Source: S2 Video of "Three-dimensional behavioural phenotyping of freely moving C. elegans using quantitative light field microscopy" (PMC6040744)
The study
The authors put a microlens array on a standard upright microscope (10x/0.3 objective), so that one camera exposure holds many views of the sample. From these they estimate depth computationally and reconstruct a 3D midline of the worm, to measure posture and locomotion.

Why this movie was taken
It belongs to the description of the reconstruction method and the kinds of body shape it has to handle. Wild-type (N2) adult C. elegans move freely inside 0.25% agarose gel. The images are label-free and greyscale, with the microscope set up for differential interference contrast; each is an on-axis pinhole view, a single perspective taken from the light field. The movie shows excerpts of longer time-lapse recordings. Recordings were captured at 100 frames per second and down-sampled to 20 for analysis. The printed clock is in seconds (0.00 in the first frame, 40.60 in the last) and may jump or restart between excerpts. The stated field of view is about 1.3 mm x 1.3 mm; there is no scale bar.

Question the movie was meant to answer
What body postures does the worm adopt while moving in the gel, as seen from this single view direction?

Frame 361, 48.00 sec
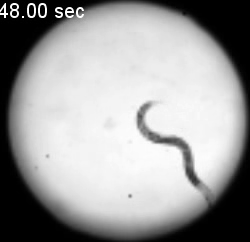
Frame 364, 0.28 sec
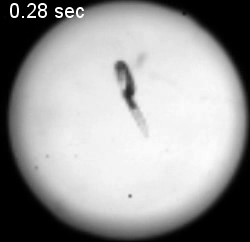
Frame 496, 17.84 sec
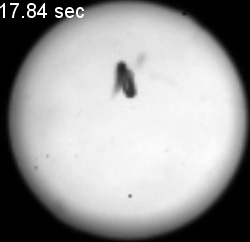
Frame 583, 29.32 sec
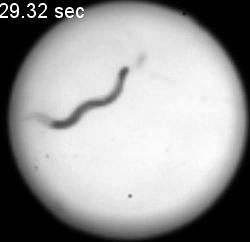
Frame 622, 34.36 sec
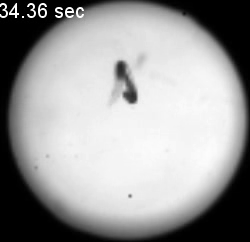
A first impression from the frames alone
The worm swaps ends inside a two-armed track, like a three-point turn. Frames: at 0.28 and 7.72 s the pale head lies in one arm and the tail in the other; at 3.72 and 11.72 s the tail fills the second arm as an S-shape. The worm then packs into a narrow coil (19.72 s). From 23.72 to 31.72 s the head and anterior intestine occupy the second arm, while the tail end backs into or near the first. The head follows almost the arc the tail made earlier. Known: burrowing or crawling worms usually reorient by an omega turn onto a new path. Inference: in soft gel a reversal can pre-form a tunnel that a later turn inside the coil lets the head use, so backing may also carve an exit. The background does not describe this use of a track by both ends.

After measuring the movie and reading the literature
Worm's head and tail take turns in one lane
A worm folded up in soft gel slid forwards and backwards so that its head and its tail took turns poking out along the same visible line (five exchanges in seven visits to one line), although this single view cannot show whether both ends were at the same depth.

The test that matters most could not be run: whether the head and tail were at the same depth. Each image is a single view with about 0.8 mm depth of field, and the authors left such coiled recordings out of 3D reconstruction.

A worm crawling on or in gel normally follows its own head, each part passing where the part in front has been, and on reversal it backs along that line. The first reader noticed the head coming out where the tail had been. That is partly right, and the best evidence is in a different arm.

In the second excerpt, an unbroken shot with a still background, the tail twice fills the left arm and withdraws as the worm packs into a coil; about five seconds later the head emerges there. Near the fold the two paths agree to 1-3 pixels, with a body about 9.5 pixels wide. Further out they part by half to more than one body width. This one event does not show the head following the whole tail arc.

The lower-right arm is more convincing. Seven visits, by head, head, tail, head, tail, head, tail, give five exchanges on one curve, each within 0.4 pixel of it on average, with a small consistent head-tail difference of about 0.5 pixel. Frames 655-685 show how: going forward, the tail is pulled out and the head comes round the coil into the lane; reversing undoes it. The third excerpt gives three more exchanges between frames 813 and 835, after which the head leaves that path. The first excerpt shows no excess retracing. A worm swimming in buffer shows no fixed lane, its centreline wandering by more than a body width, but a simple re-occupancy score is as high in swimming as in gel, so I do not rely on it.

The proposed cause, a reversal carving an exit, is not supported: the head was seen in the lower-right lane before the tail, and the left arm may be the way the worm came in. A looped track with one exit lane, travelled both ways, is enough. That the lane is an open channel is inferred. Two lanes stacked in depth, or a vertical crack seen edge-on, would look the same.

The nearest known result is the source paper's Fig 4b, where another wild-type worm's 3D midlines lie over one another on one track with branching head excursions. Coiled turns on plates and path-following in a channel on agar are also known. What is left as new is the exchange of ends in one projected lane, in two excerpts: a new case of a known kind, of modest interest.

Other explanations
1. Stacked lanes, or a vertical crack seen edge-on: the ends lie at different depths in one near-vertical plane and projection merges them. FOR: excerpts 2 and 3 often collapse to a straight streak. AGAINST: the left arm's S-shape lies in the image plane, though that does not exclude it for the lower-right lane. Cannot be decided here. About 35%.

2. Ordinary coil geometry, a worm beating in place over its own area. FOR: re-occupancy is just as high in swimming (0.87 vs 0.46 rotated). AGAINST: centreline spread is 0.03-0.04 body widths in the lane versus 1.3-1.7 in swimming; but the lane was picked after seeing it and the swimming columns were not, so this is a contrast, not a significance test. About 10% for the lower-right lane; quite possible for the single left-arm event.

3. For the left arm only (a separate question from 1 and 2): the tail backs along the path by which the worm came in, cut by the head before the excerpt starts. Not testable; follows from the body following the head. About 60%.

4. Splice, drift or head/tail mislabelling: splice and drift excluded; mislabelling unlikely because the ends differ in width and darkness.

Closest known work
Nearest: PMC6040744 (source, opened). Same gel and method; Fig 4b shows 3D forward/reverse shuttling on one track. New here is only that head and tail alternate in one projected lane.
PMC5030097 (opened at keyword passages): omega and delta turns through self-occluding coils, reversal then turn then forward; same kind of reorientation; flat plate, and no test of the head re-entering the tail's path in the passages read.
PMC2430527 (opened at keyword passages): on agar the body lies in a shallow channel that restricts side-slip, so each segment follows the one in front; gives the mechanism; a surface, no exchange of ends.
PMC6811592 (not opened, opening of abstract only): burrowing assay in Pluronic gel; no track re-use in the part seen.

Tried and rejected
Pixel re-occupancy vs rotated controls: excerpt 1 0.45 vs 0.47, excerpt 2 0.82 vs 0.33, excerpt 3 0.82 vs 0.31, swimming 0.87 vs 0.46; high in swimming too, so rejected as evidence for a gel channel, and against the idea in excerpt 1. Edge sharpness as a depth cue: measured, dropped because the pinhole view has 0.8 mm depth of field. Not run: the first reader's test with 3D midlines, beads or different gel concentrations (no data), and the lane centreline test in excerpt 1. Literature searches for track re-use or 3D burrowing gave nothing closer.

